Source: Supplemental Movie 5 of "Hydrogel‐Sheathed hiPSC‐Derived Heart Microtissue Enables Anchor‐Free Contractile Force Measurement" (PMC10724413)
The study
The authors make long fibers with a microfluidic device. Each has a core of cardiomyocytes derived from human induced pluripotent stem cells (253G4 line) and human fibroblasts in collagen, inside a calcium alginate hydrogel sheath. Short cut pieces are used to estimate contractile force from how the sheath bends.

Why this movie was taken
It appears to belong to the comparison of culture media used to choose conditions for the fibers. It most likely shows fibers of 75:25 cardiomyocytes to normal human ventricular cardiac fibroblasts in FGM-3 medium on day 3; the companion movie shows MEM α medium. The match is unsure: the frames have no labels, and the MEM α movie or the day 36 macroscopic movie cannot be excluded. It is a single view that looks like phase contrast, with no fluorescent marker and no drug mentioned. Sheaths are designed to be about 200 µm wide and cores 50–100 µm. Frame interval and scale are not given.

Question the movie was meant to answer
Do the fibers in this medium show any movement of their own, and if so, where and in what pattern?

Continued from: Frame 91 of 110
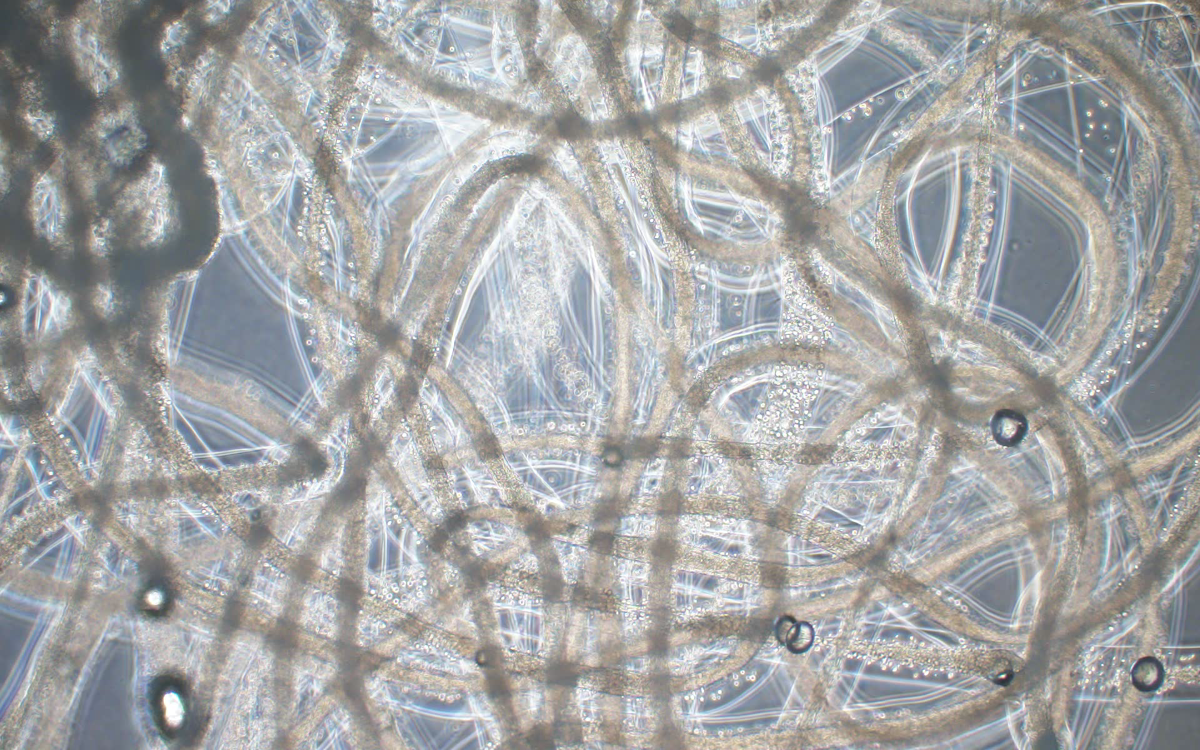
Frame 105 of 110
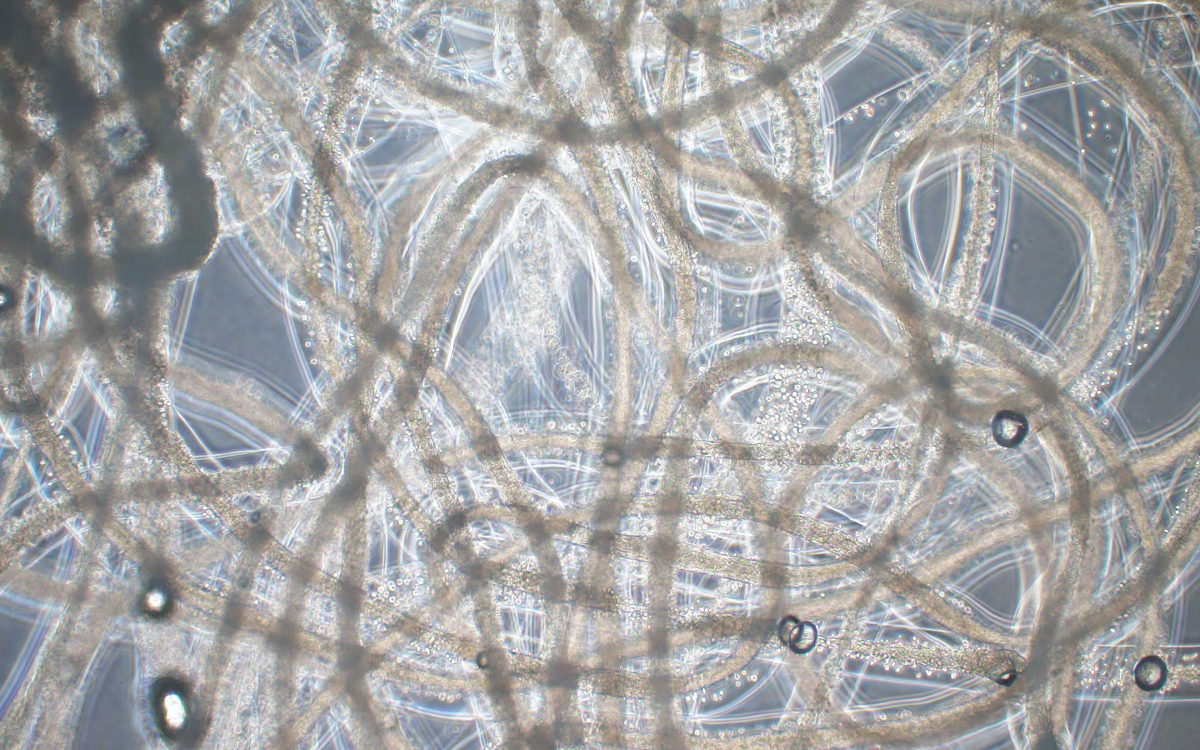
The sequence outside the loop and far group runs through once more while those two regions rest. The crossing above the loop peaks near frame 93 and sinks back by about 98. The cords below the dark clump slide inward around frame 95, about four frames after the crossing's lift as in every earlier cycle, hold, and return near 100. The strands flanking the loop jerk toward the clump around frame 99 and ease back. That fixed order, repeated four times, is what travelling excitation in connected cores would give, although mechanical relays between touching sheaths could also preserve it.

The bubbles among the far lower cords drift slightly away from the clump as the near cords slide, then slip partly back. They are probably being tugged by this activity rather than slowly recoiling. The loop's crown stays raised.

In the loop and far group the cardiomyocytes are probably between action potentials, with low cytosolic calcium keeping most cross-bridges detached while membrane potential drifts toward threshold. The far group last pulled around frame 79, so 26 frames of waiting still falls within its earlier 25 to 27, and the loop is not yet overdue.

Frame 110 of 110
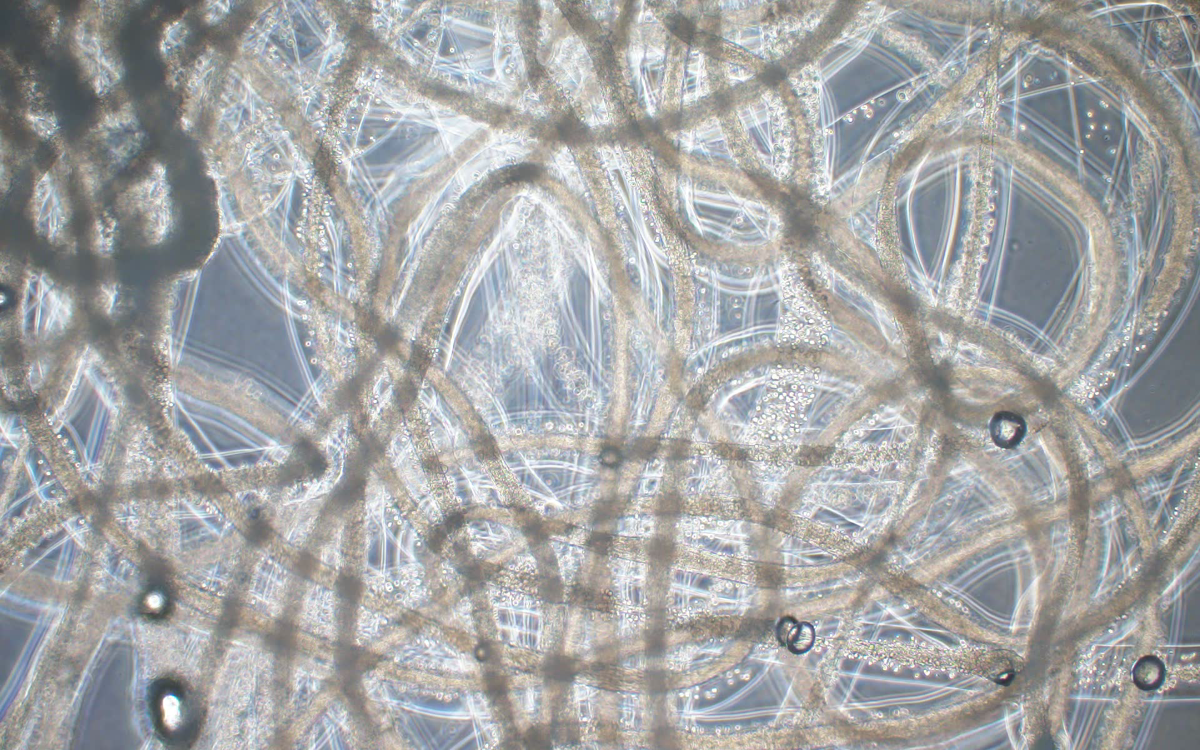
The central loop starts its fourth pull here. Its crown holds at first, then dips toward the open centre over the last three steps, while the small bubble among the lower cords rises about one frame later, as in every earlier loop pull. Onsets near frames 19, 50, 78 and now 108 repeat every 28 to 31 frames, as expected of spontaneous cardiomyocyte firing.

The blunt-ended core and its bubbles shift only slightly toward the dark clump, late and alongside the loop. This could begin the far group's fifth pull or be passive drag. Either way, that group has now waited about 31 frames, longer than its earlier 25 to 27. Lengthening waits that approach the loop's period could mean electrical or mechanical entrainment, or simply slowing of a local pacemaker. In other work, cardiac spheroids that did not touch came to beat together through mechanical coupling alone (PMC8313529), so tugging between sheaths is a realistic route.

The movie ends before release. It supports repeated, localised beating in a mostly fixed order, without locating the pacemaker cells or proving coupling.

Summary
Each fiber has a core of iPSC-derived cardiomyocytes and fibroblasts in collagen. Cardiomyocytes probably depolarize without a pacemaker, releasing calcium that drives sarcomere shortening. The core then bends its alginate sheath and drags touching neighbours; calcium clearance lets the sheath and collagen recoil. Calcium and voltage were not imaged.

Several regions showed repeated pull and release. The central loop pulled around frames 19, 50, 78 and 108, the last unfinished when the movie ended, and a long lower cord followed it by about one frame each time. The crossing above the loop lifted by frame 2 and around 32, 63 and 91. Cords below the dark clump slid inward around 5, 36, 67 and 95, and strands flanking the loop jerked around 9, 40, 72 and 99. The far lower cords pulled by frame 2 and around 27, 52 and 79, together with cords beside the loop's clump-side limb, and began releasing around frames 4, 31, 56 and 83. The quietest stretches were frames 11–17 and 42–48. Frame interval is unknown, and a short stretch may be missing after frame 1, so beat rates cannot be given.

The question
Largely answered. The fibers move repeatedly in distinct places, best seen in frames 26–41, 50–69 and 76–100. Fast pulls, reversals and reproducible regional timing favour spontaneous beating over drift or stage movement, with no stimulation mentioned. The pattern is not one simultaneous beat. Loop, crossing, below-clump cords and flanking strands move in a fixed order that repeats every 27 to 31 frames. The far lower cords keep a different rhythm of about 25 to 27 frames, then wait longer at the end. The movie cannot identify which cores contract or which are dragged. Without labels it says nothing certain about the medium.

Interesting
1. The crossing followed the loop by 13 to 14 frames in each of the three cycles that could be timed. The below-clump cords came about four frames after the crossing, and the flanking strands about 22 after the loop. These lags stayed constant even when the period changed from 31 to 28 frames. Excitation may travel along a long coiled core, slowed by fibroblasts as in other cardiomyocyte networks (PMC3123623); a shared pacemaker or mechanical relay could also do it. Confidence in the order is high, in the cause low. Calcium imaging along traced cores, then cutting them between regions, would test it.

2. The far cords' lag behind the loop shrank from about eight frames to three, then two, and no full fifth far pull had developed when the movie ended. This could mean entrainment through cores or through mechanical tugging, which alone can synchronise human cardiac spheroids (PMC8313529), or coincidence between similar periods. Confidence is low with so few beats. Longer recordings and separating touching sheaths would distinguish these.

3. Each complete loop pull lasted six to seven frames at half height, with a fast onset and a gradual release. The far cords' pulls were similar in length. This could reflect prolonged action potentials, slow calcium clearance or sheath mechanics. Confidence in the duration is high, in its cause low. Simultaneous voltage, calcium and force recording with known timing, with and without the sheath, would test it.

